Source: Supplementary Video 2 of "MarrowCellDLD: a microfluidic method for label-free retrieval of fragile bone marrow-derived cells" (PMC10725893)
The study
The authors build a microfluidic chip with an array of micropillars (deterministic lateral displacement, DLD), designed to sort cells by size without labels, and test it on cultures containing bone marrow adipocytes or megakaryocytes at mixed stages of differentiation.

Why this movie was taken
It is one of two videos of the chip in operation. It shows the outlet end, where the pillar array finishes with rows of straight pillars and the main channel divides into two subchannels. Labels in the frame mark the large cell fraction outlet (left) and the small cell fraction outlet (right). The sample is not named; it is probably a suspension of mouse OP9 stromal cells after adipocyte induction (cells about 7 to 40 µm), but this is unsure. Single greyscale transmitted-light view, no fluorescent marker. Scale bar 200 µm. Frame interval and playback speed are not stated, and many frames are repeats.

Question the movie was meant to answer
Where across the channel do particles of different sizes travel as they leave the pillar array, and which outlet does each enter?

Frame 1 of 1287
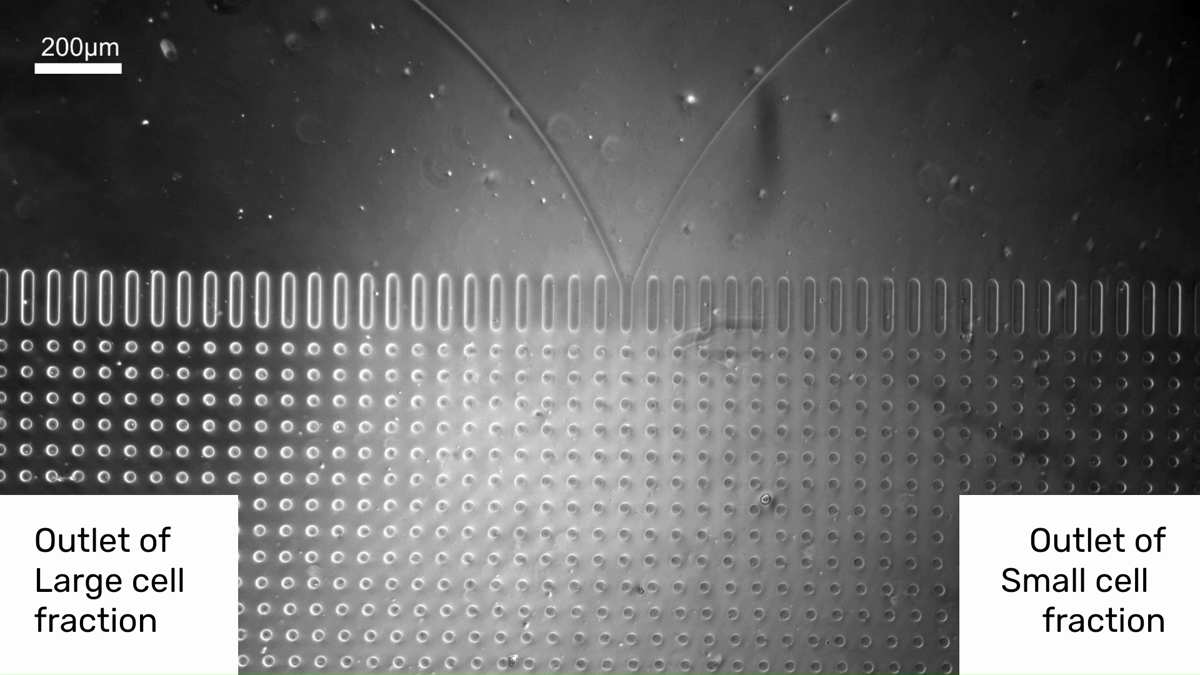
The system is a suspension of cultured marrow cells, probably OP9 stromal cells after adipocyte induction, being carried through a size sorter. Induced cultures are mixed: as stromal cells mature into adipocytes they store triglyceride in lipid droplets and generally swell, becoming fragile and prone to float (PMC6027917), while less mature cells stay smaller. Size can therefore stand in, imperfectly, for maturation, and no label or harsh handling is needed.

In deterministic lateral displacement, each pillar row is slightly offset from the last. A cell below the critical diameter follows the streamlines weaving between posts; a larger one is bumped sideways along the post columns, here toward the large-fraction side. Soft cells can deform and behave as if smaller (PMC4213443). In this view the upstream columns lean that way by about 5 µm per 60 µm row, but the last nine rows of round posts are aligned, so bumping can be expected only upstream of them. With gaps of about 35 µm, the usual formula for round posts (PMC12113680) puts the critical diameter near 15 µm for rigid spheres. The divider then turns lateral position into outlet choice.

At this moment a large elongated body is already far down the large-fraction subchannel, while several small streaked bodies lie in the outer small-fraction subchannel. Their streaks suggest transport, but one view cannot show their paths. A rounded body among the posts could be stuck, and many specks may be residue.

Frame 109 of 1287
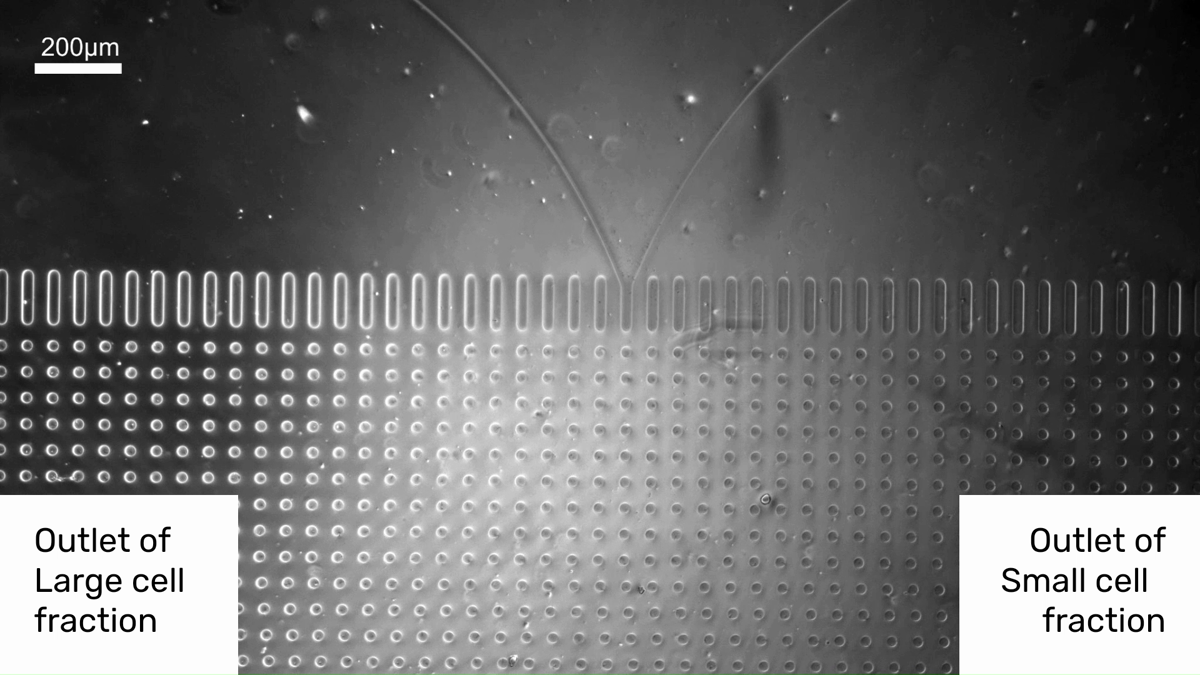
The flow carries a large body from the posts into the large-fraction outlet, and it can be followed throughout. It enters view about 490 µm onto the large side, shifts some 30 µm further that way while crossing the leaning columns, leaves the straight pillars about 540 µm from the divider, and is now well down the large-fraction subchannel. That shift matches a cell being bumped along the columns. It is bright, about 20 µm wide and 30–40 µm long including blur. A lipid-filled adipocyte would fit, since triglyceride droplets refract light strongly, but a small clump or debris is possible. Its elongation may be motion smear as much as stretching.

Another body shows the opposite behaviour. It starts about 215 µm onto the small side, does not shift toward the large side among the leaning columns, and leaves through the small-fraction outlet. Farther out, small bodies about 13 µm wide pass steadily down the small-fraction subchannel, mostly more than 800 µm from the divider. They are probably stromal cells or immature adipocytes below the critical diameter.

The rounded body among the posts has not moved, so it is probably stuck. Many bright specks are also fixed and are probably residue.

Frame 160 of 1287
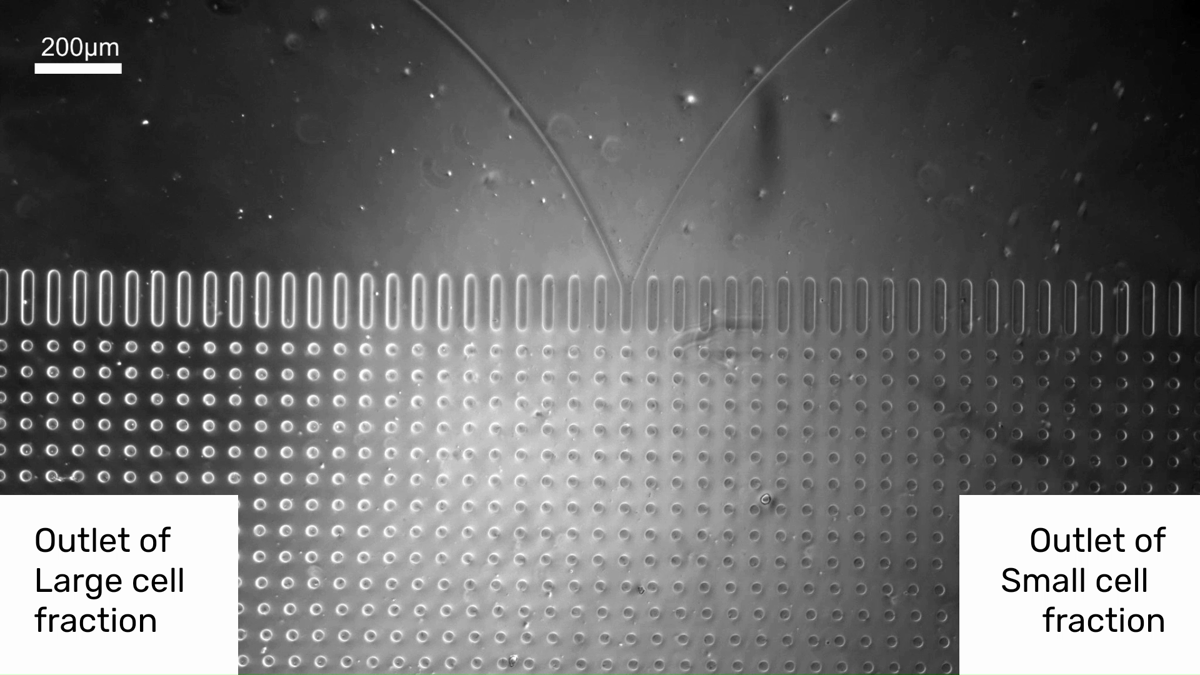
The small-cell stream becomes denser. Small bodies have been passing down the small-fraction subchannel all along, and their number in view now rises from about nine to fifteen. They emerge from the straight pillars about 800–1,200 µm from the divider and are carried downstream, unlike the fixed specks. Each is about 13 µm wide and 20 µm long including blur, narrower than the earlier large body. They are probably stromal cells or immature adipocytes with little stored lipid, although debris is possible.

Their lane lies well away from the divider, and no comparable stream appears on the large side. That fits cells below the critical diameter weaving between the posts without net sideways displacement. They are too many and too alike to follow individually through the dim outer posts, so this rests mainly on where they emerge. The rise in number suggests uneven feeding of the suspension.

The large body has been swept out, and no successor is evident.

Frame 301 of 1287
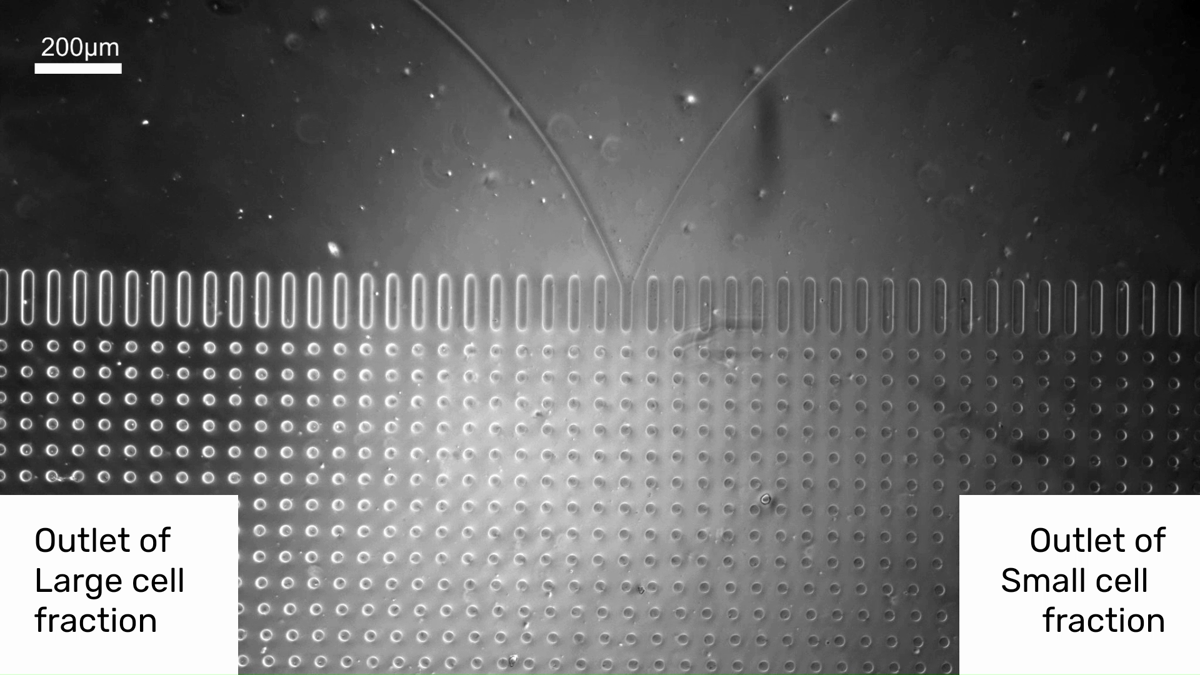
The flow delivers two more large bodies, one after the other, into the large-fraction outlet. The first travels close to the divider, about 90 µm onto the large side, with almost no sideways shift, and leaves by that outlet. The second crosses the leaning columns about 610–640 µm onto the large side, moves roughly 25 µm further that way there, and has just cleared the straight pillars. Each is bright and about 20–30 µm long, with blur. Mature, lipid-filled adipocytes would look like this, though clumps remain possible.

The contrast is informative. The outer body follows the post columns, as repeated bumping predicts; the near-divider body, slightly narrower, does not, so it may be close to the critical diameter or softer. Starting position could also matter, since large bodies clearly do not share one lane.

On the small side, a middling body about 17 µm wide leaves some 430 µm from the divider, and another is among the posts about 230 µm onto that side. The stream of small, probable stromal or immature cells farther out stays dense throughout.

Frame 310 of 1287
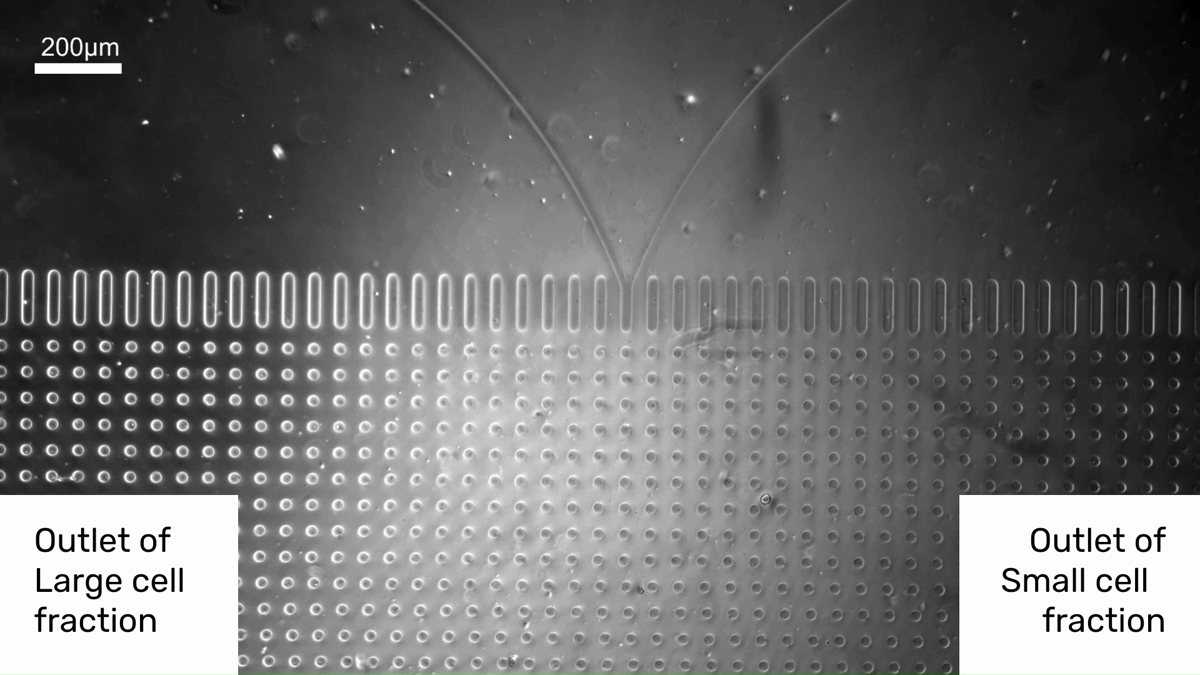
The large body that had just cleared the straight pillars is now carried about 250 µm further down the large-fraction subchannel, step by step. It also drifts over 100 µm away from the divider, roughly parallel to the divider's curved wall. This drift is not sorting: with no posts left to bump it, the body is probably just following streamlines that bend as the channel divides. Its outlet was set by where it left the array.

It travels as one unit, so any clump is holding together, and if it is a single cell it shows no visible rupture after the posts. Its long axis lies along its path, so motion blur may contribute. The bright lobes within it could be lipid droplets or two adhering cells; the image cannot separate these.

Opposite, the stream of small, probable stromal or immature cells continues about 900–1,300 µm from the divider, carried outward on the mirror-image course. A middling body is still climbing through the posts on that side. The stuck body among the posts remains in place.

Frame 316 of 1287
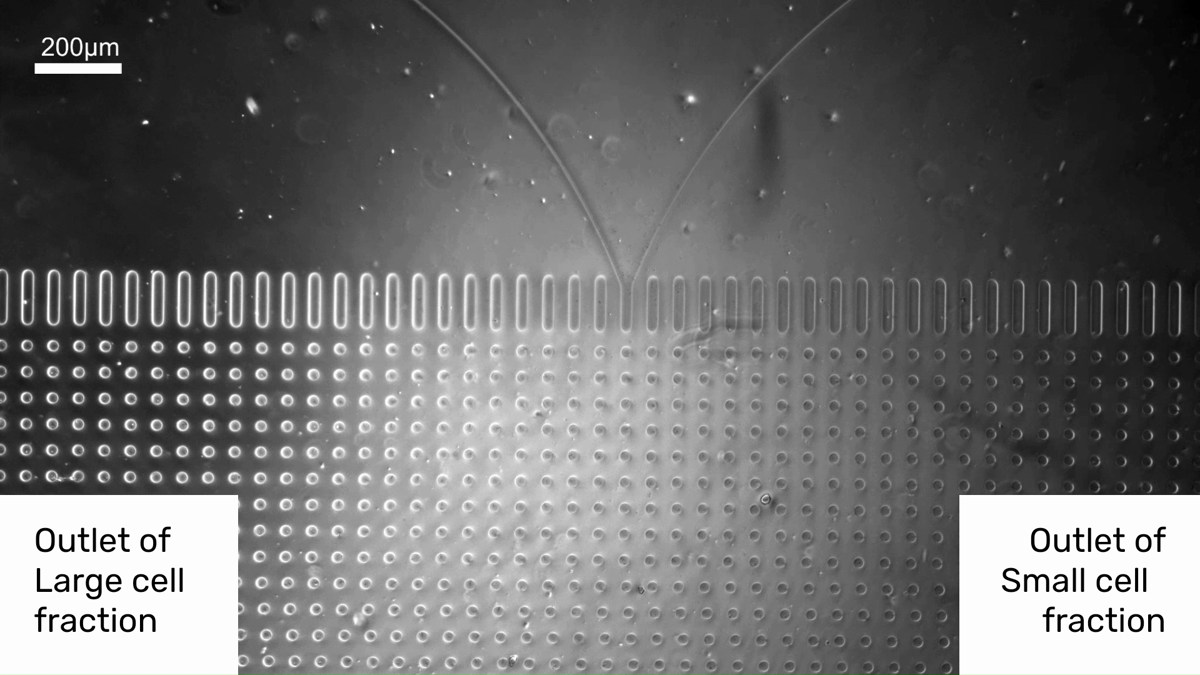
The flow is bringing another large body through the leaning columns of round posts, already well inside the large-fraction half, about 600 µm from the divider. It shows as a bright body roughly 30 µm long, where the previous frame had a bright spot at the lower edge of view. It advances about 100 µm with too little sideways movement over so short a stretch to show whether it is being bumped. Its position this far over means that, if it started nearer the centre, most of its displacement happened upstream, out of view. The gaps between posts, about 35 µm, are wider than such bodies look across (about 20 µm), so a lipid-filled adipocyte of this size need not squeeze to pass.

The previous large body moves about 120 µm further down the large-fraction subchannel, still drifting outward. It remains in one piece with its long axis along its path, supporting passive transport on diverging streamlines. The small-cell stream opposite continues, mostly about 1,000–1,300 µm from the divider.

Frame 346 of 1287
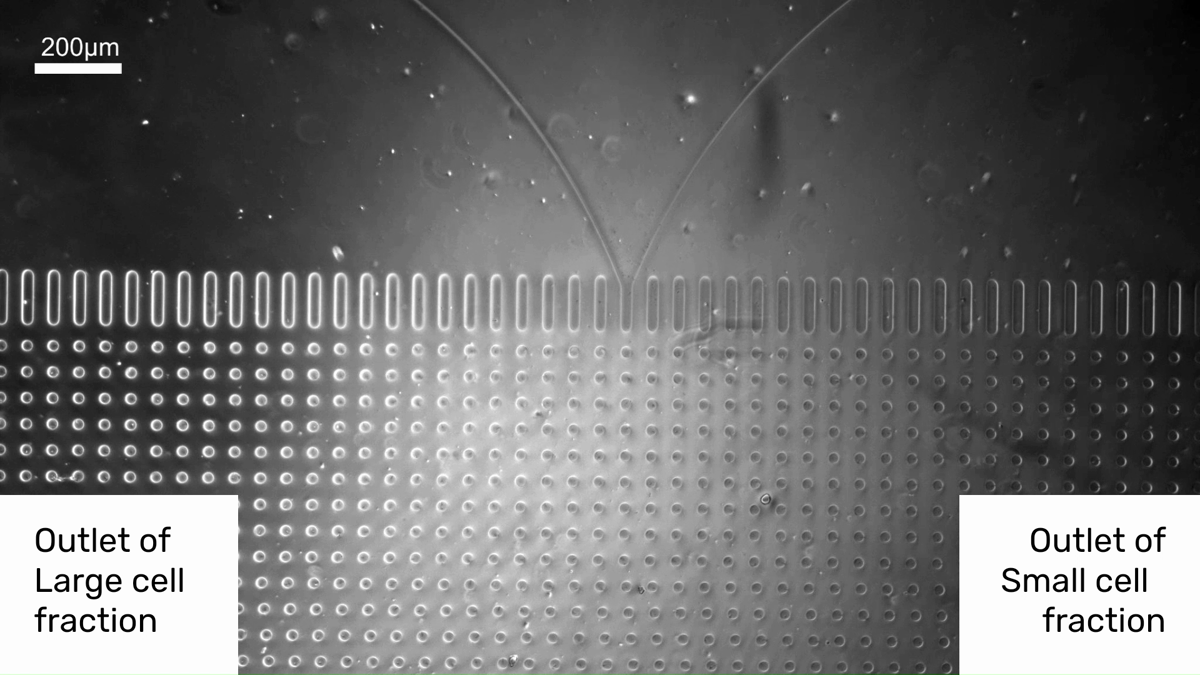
The large body completes its passage from round posts to outlet and emerges intact in the large-fraction subchannel, roughly 650–670 µm from the divider. It moves about 30 µm further toward the large side among the posts. Part of this comes in the leaning rows, at a rate close to the lean of the columns, as bumping predicts. The rest comes in the last nine rows, which are aligned and cannot bump it that way, so streamlines spreading toward the outlet probably carry it.

The body never visibly stalls, which argues against lasting adhesion or wedging. It lies against one pillar's edge in the slot, with free space on its other side, so no squeezing is needed. If it is a lipid-filled adipocyte, keeping its form afterward suggests gentle transit, though viability cannot be judged.

The preceding large body has left by the same outlet. Opposite, a middling body leaves the posts about 300 µm onto the small side and enters that outlet, moving away from the large side as it crosses the last rows. The small-cell stream beyond it continues, so both fractions are being delivered in this interval.

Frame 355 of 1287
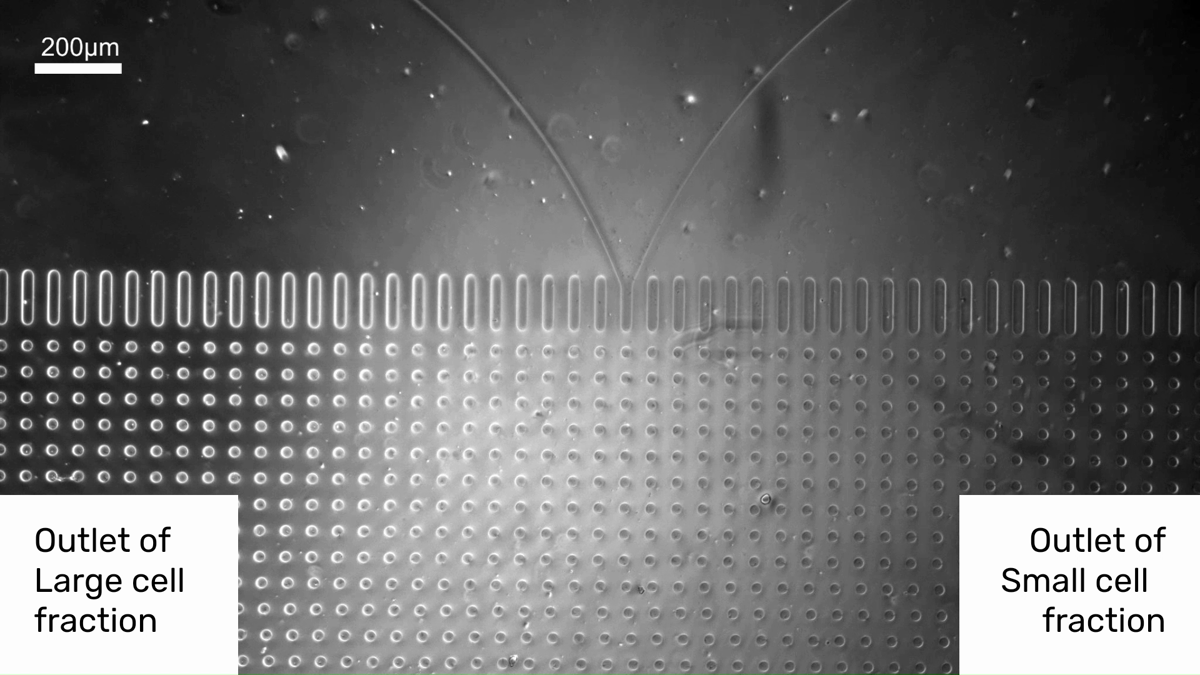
The flow carries material down both outlets at once. The large body is swept about 260 µm further into the large-fraction subchannel, drifting roughly 130 µm outward. It moves in steps of nearly equal length and stays in one piece, as expected of a passive particle on diverging streamlines rather than one still being sorted. If it is a lipid-filled adipocyte, there is no visible sign of delayed rupture after the posts.

On the other side, the middling body that left the posts about 300 µm from the divider travels about 200 µm down the small-fraction subchannel, curving outward the opposite way. It looks narrower than the large one, about 12–15 µm across. The mirrored drift supports the view that the dividing channel, not cell size, sets these late paths. Farther out, the stream of small bodies persists, with some leaving and others appearing among the last posts. These could be stromal cells or immature adipocytes, though debris is possible.

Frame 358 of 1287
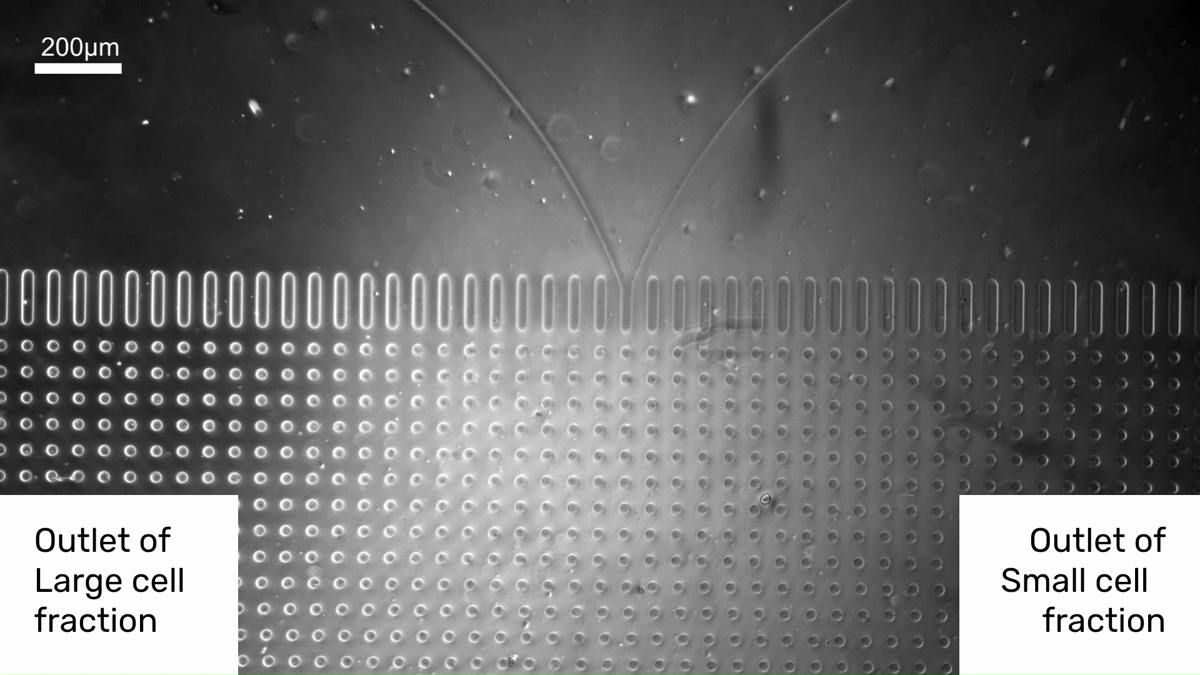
The flow carries the large body about 120 µm further down the large-fraction subchannel, still drifting outward at about the same angle and still in one piece. This continues its passive transport without adding evidence about sorting. It remains bright, but whether that comes from stored lipid or from a clump is still open.

In the small-fraction subchannel, the middling body followed in the last note moves about 90 µm the opposite way. It advances less and veers outward more steeply than the large one. This probably reflects its streamline: it travels closer to the divider's curving wall, where flow should be slower and more sharply turned. Its height in the channel could also matter.

Other small bodies shift or newly appear farther out, about 900–1,200 µm from the divider, continuing the stream of probable stromal cells or immature adipocytes. No new large body is evident leaving the array.

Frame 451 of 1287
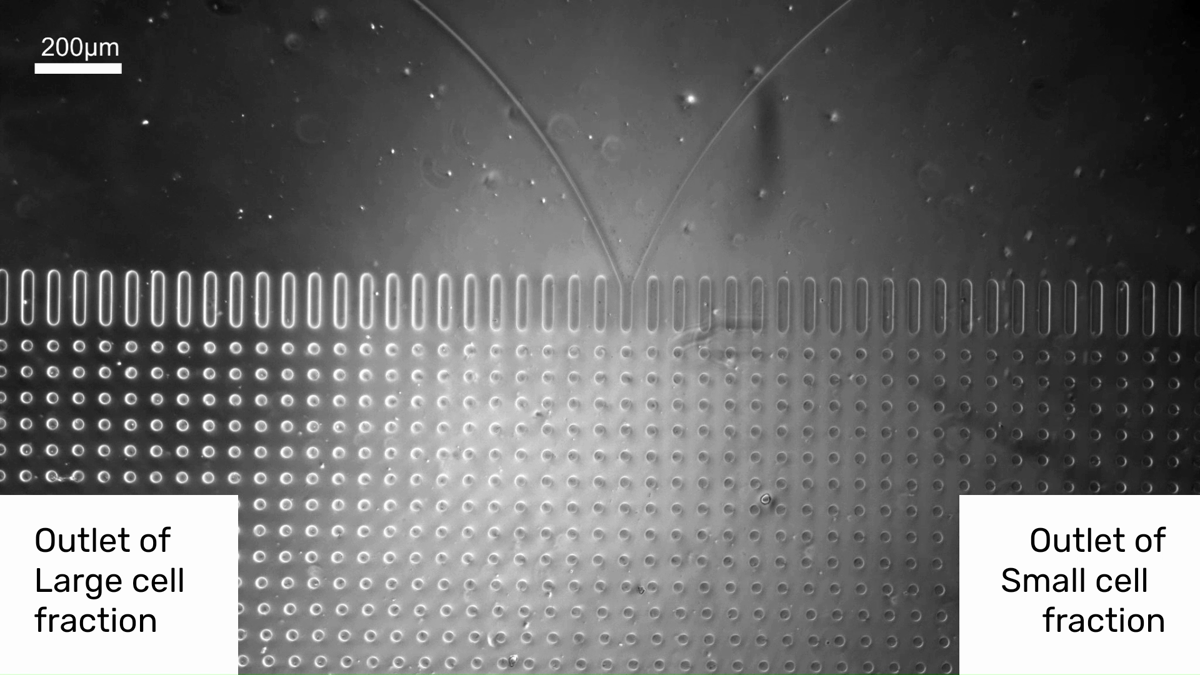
The array delivers mainly small material until the end of this interval. The last large body has been swept out through the large-fraction subchannel, and a long gap follows. A successor is only now entering at the upstream edge of view, about 300 µm onto the large side. Large bodies are therefore scarce compared with small ones. Well-filled adipocytes may be a minority in this mixed culture, and their tendency to float (PMC6027917) could also thin them out in the feed, though that is a guess.

On the small side, the stream thins to about four to eight bodies per view and then recovers to more than a dozen. Bodies roughly 13 µm wide lie just beyond the straight pillars, about 900–1,300 µm from the divider. These are probably stromal cells or immature adipocytes, though debris remains possible. That the lane stays in the same outer region as numbers fall and rise supports a preferred small-cell path. The stuck body among the posts remains in place without visibly blocking this traffic.

